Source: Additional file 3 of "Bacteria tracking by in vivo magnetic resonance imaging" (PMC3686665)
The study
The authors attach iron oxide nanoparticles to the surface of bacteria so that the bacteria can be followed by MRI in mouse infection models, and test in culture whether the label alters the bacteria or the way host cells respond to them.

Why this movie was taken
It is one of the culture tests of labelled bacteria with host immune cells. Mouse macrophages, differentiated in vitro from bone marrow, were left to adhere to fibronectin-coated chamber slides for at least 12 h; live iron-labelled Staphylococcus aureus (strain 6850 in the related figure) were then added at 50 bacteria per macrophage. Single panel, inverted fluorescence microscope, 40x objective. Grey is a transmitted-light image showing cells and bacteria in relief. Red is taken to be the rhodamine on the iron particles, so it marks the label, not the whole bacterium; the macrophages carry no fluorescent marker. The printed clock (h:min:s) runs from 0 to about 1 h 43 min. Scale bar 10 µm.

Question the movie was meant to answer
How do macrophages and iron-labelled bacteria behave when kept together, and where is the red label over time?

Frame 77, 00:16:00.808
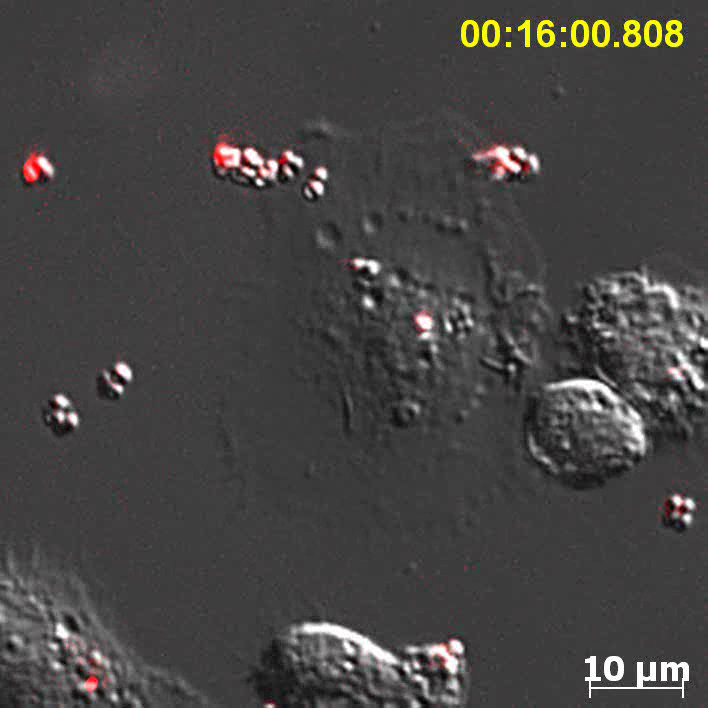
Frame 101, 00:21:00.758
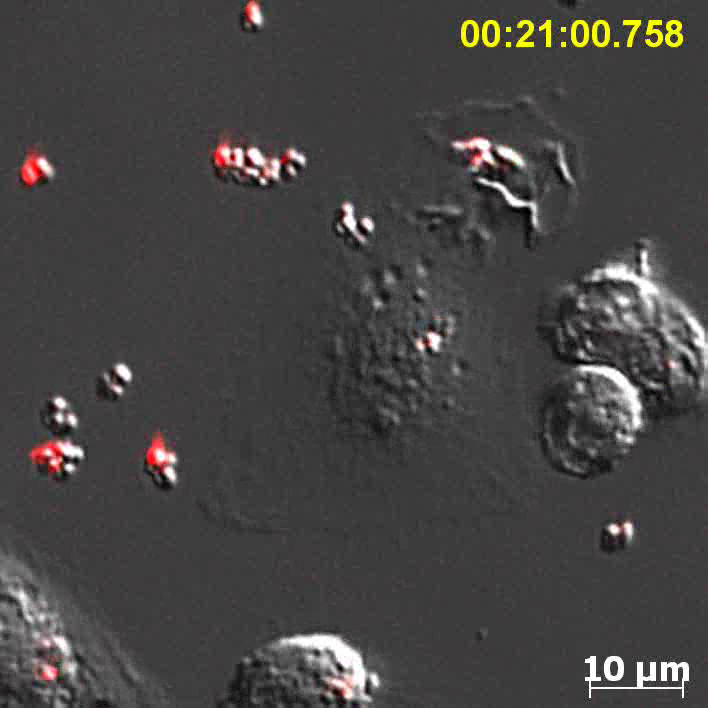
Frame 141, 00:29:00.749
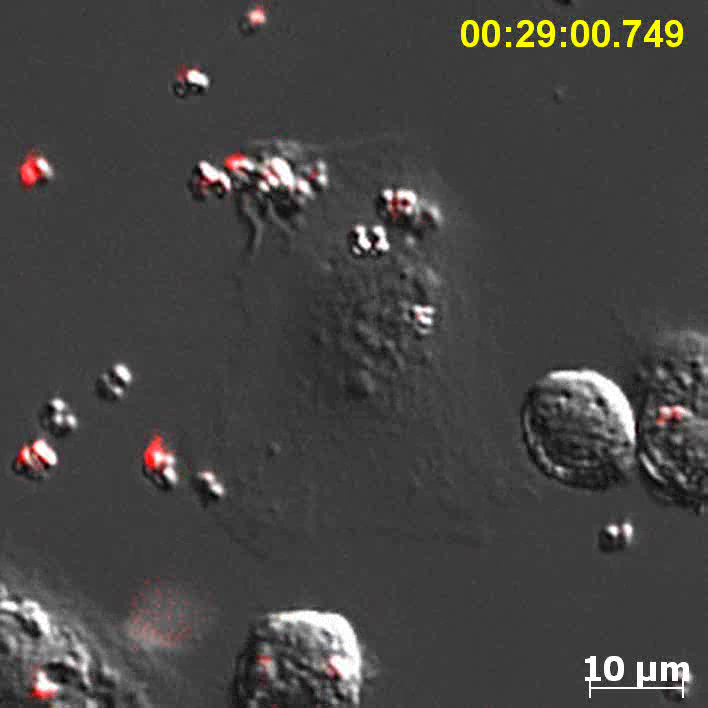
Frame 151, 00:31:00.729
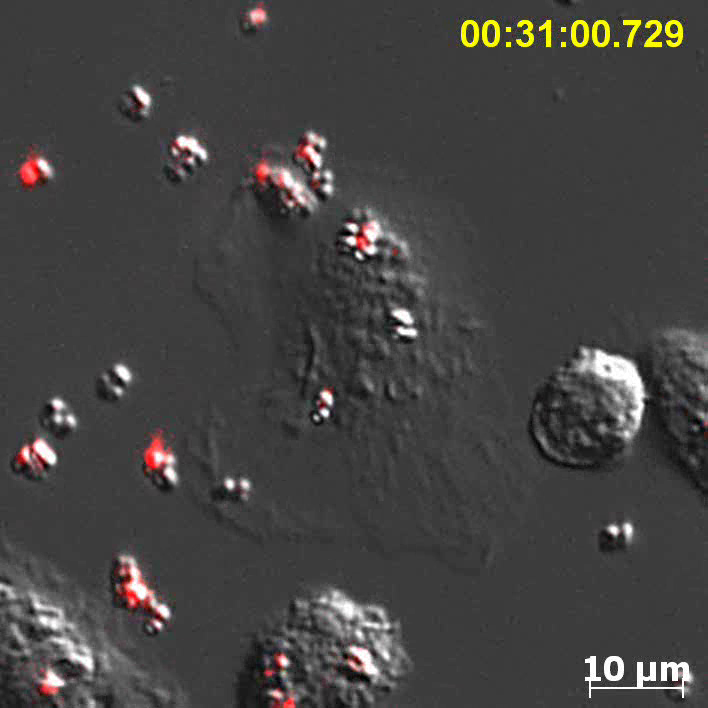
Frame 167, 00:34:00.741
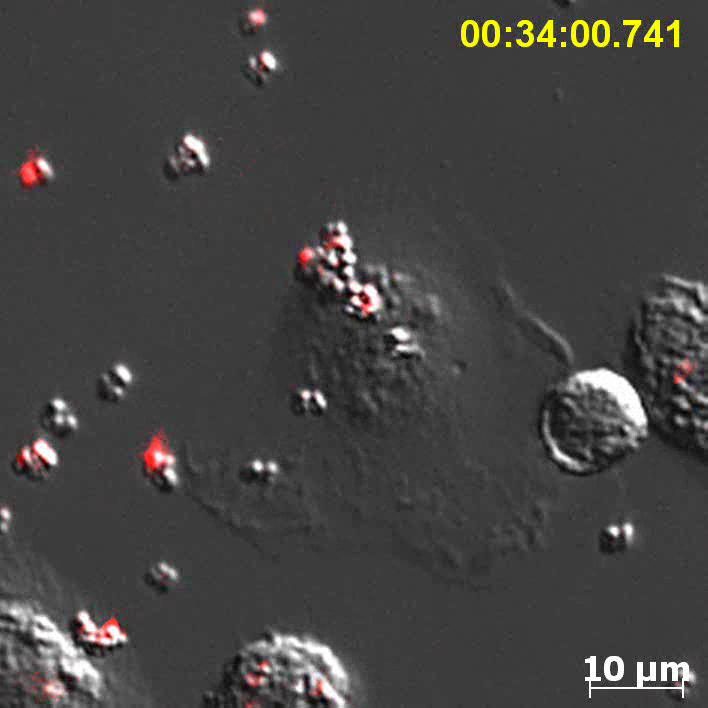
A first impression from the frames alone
Label-poor cocci are moved inward before brightly labelled ones beside them, in three side-by-side cases. Frames: at 16–21 min faintly labelled cocci leave the left-hand cluster and ride inward while the bright part stays. At 27–34 min an almost unlabelled pair settles next to the bright lower-left cluster and is carried inward, while that cluster stays put. At 101–103 min an unlabelled pair moves about 4 µm while the labelled cluster moves less than 2 µm. Inference: a dense iron coat may mask surface ligands or slow receptor binding, so the label might affect capture after all, which is the study's own question. Counter-evidence in the same movie: the lower-left and granular macrophages take up labelled clusters within minutes, and clump size and substrate grip also differ between the compared bacteria.

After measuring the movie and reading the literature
Dim bacteria first? Position explains it better
A macrophage pulls in some dimly labelled bacteria before bright neighbours, but in all four side-by-side comparisons looked at the first to move was the one nearer to or already under the cell (dim in two, bright in two), so this film shows no effect of the label.

Tests that this claim needs but could not get come first: no matched comparison of capture time against label is possible in one movie, and an automatic outline of the cell failed, so cell edge positions are judged by eye. What follows is a check on three hand-picked cases plus one more.

In case 1 a dim pair leaves the top-left chain at about 15 min and travels 8 um towards the cell body. It was the chain member nearest the cell. All that stayed was brighter, which favours the reader. But when ruffles cover the chain at 28 min even its brightest end goes, at 1.8 um/min against 1.0 for the dim pair.

In case 2 the dim pair falls between bright cluster and cell. The lamella edge runs between them, so only the pair is on the cell side. The cluster is overrun about an hour later.

In case 3 the reader's 4 um against under 2 um is right for 101-103 min. Yet the bright cluster was covered first and started first, 1.7 against 0.4 um in one image step, with settled references still. The dim pair then moved farther and caught up.

The lower-left macrophage gives a fourth, opposite comparison: it draws in a bright clump close by while a dim pair farther out does not move.

So the first mover was the bacterium reached first in 4 of 4 comparisons, and the dimmer one in only 2 of 4. This is seen in two macrophages of one film; the cause is inferred. It agrees with work on E. coli in which contact does not dislodge surface-bound bacteria but a lamellipodium pushed beneath them does.

Several measurements do not fit position alone. The bright lower-left cluster was approached or touched several times without moving. The dim pair outran the bright cluster late in case 3. A dim pair close to the cell body drifted 12 um outward and was not taken in, although another dim pair touching it was. A dim pair at the right edge moved slowly. The last two also speak against 'dim goes first'.

Brightness is itself a soft measure: white relief highlights hide red, and focus drifted until a refocus at 97 min.

The source paper says the label does not affect uptake. Figure 2B and this movie show labelled bacteria only; the additional files opened hold no macrophage data. The movie neither proves nor disproves that statement, and a label effect of moderate size is not excluded.

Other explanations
(1) Dense iron coat slows capture. For: 2 of 4 comparisons dim-first; everything left behind in case 1 was brighter; the bright cluster's failed touches; the dim pair's greater travel in case 3. Against: 2 of 4 bright-first; brightest chain end moves faster than the dim rider; dim pairs also stall or drift away; a dim pair settled since about 3 min also stayed until about 98 min. Not excluded, about 0.08.
(2) Clump size and substrate grip, independent of label: riders are pairs, the stay-behinds are clumps. Against: the whole chain later moves faster than the pair. Overlaps with the best explanation; not separable.
(3) A particle deposit glues the lower-left cluster to glass: its red lies partly beside the coccus, and red bodies beside cocci are seen for other particle types in Additional file 1. One object, about 0.07.
(4) Display: saturation, defocus and bleaching blur 'label-poor' against 'unlabelled', but do not explain 16 against 95 in the same image. Alone about 0.03.

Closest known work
PMC3791455 (opened by keyword) is nearest: macrophages on fibronectin-containing coating lift surface-bound E. coli only when a lamellipodium protrudes under them; filopodial contact alone, up to 40 min, did not displace them. Same: contact without movement, then movement when the lamella covers. Differs: E. coli fimbriae, no label. PMC11596049 (opened by keyword): mixed coated/bare bead clusters are engulfed whole, but the bare part is pinched off if held; resembles the chain losing an end pair, then moving as a unit. PMC2703801 (search abstract only): counts bound and internalised S. aureus. Left as new: nothing established; only the untested idea that iron load affects lift-off. No paper testing that turned up in 6 searches.

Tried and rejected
Automatic cell-footprint segmentation from temporal texture failed: contours scatter over background and miss visible lamella; edge position stays a judgement by eye. Kymographs show when objects are overrun but not the faint edge. Nearest-neighbour tracking lost objects in ruffles, so box-limited components were used. Registration of the case 3 pair scored only 0.28-0.81, so its later steps are weak; the cluster scored 0.76-1.0. Latency against label was not tested statistically: too few objects, unmatched contact times. Drift rejected: two settled references moved 0.1 um or less.

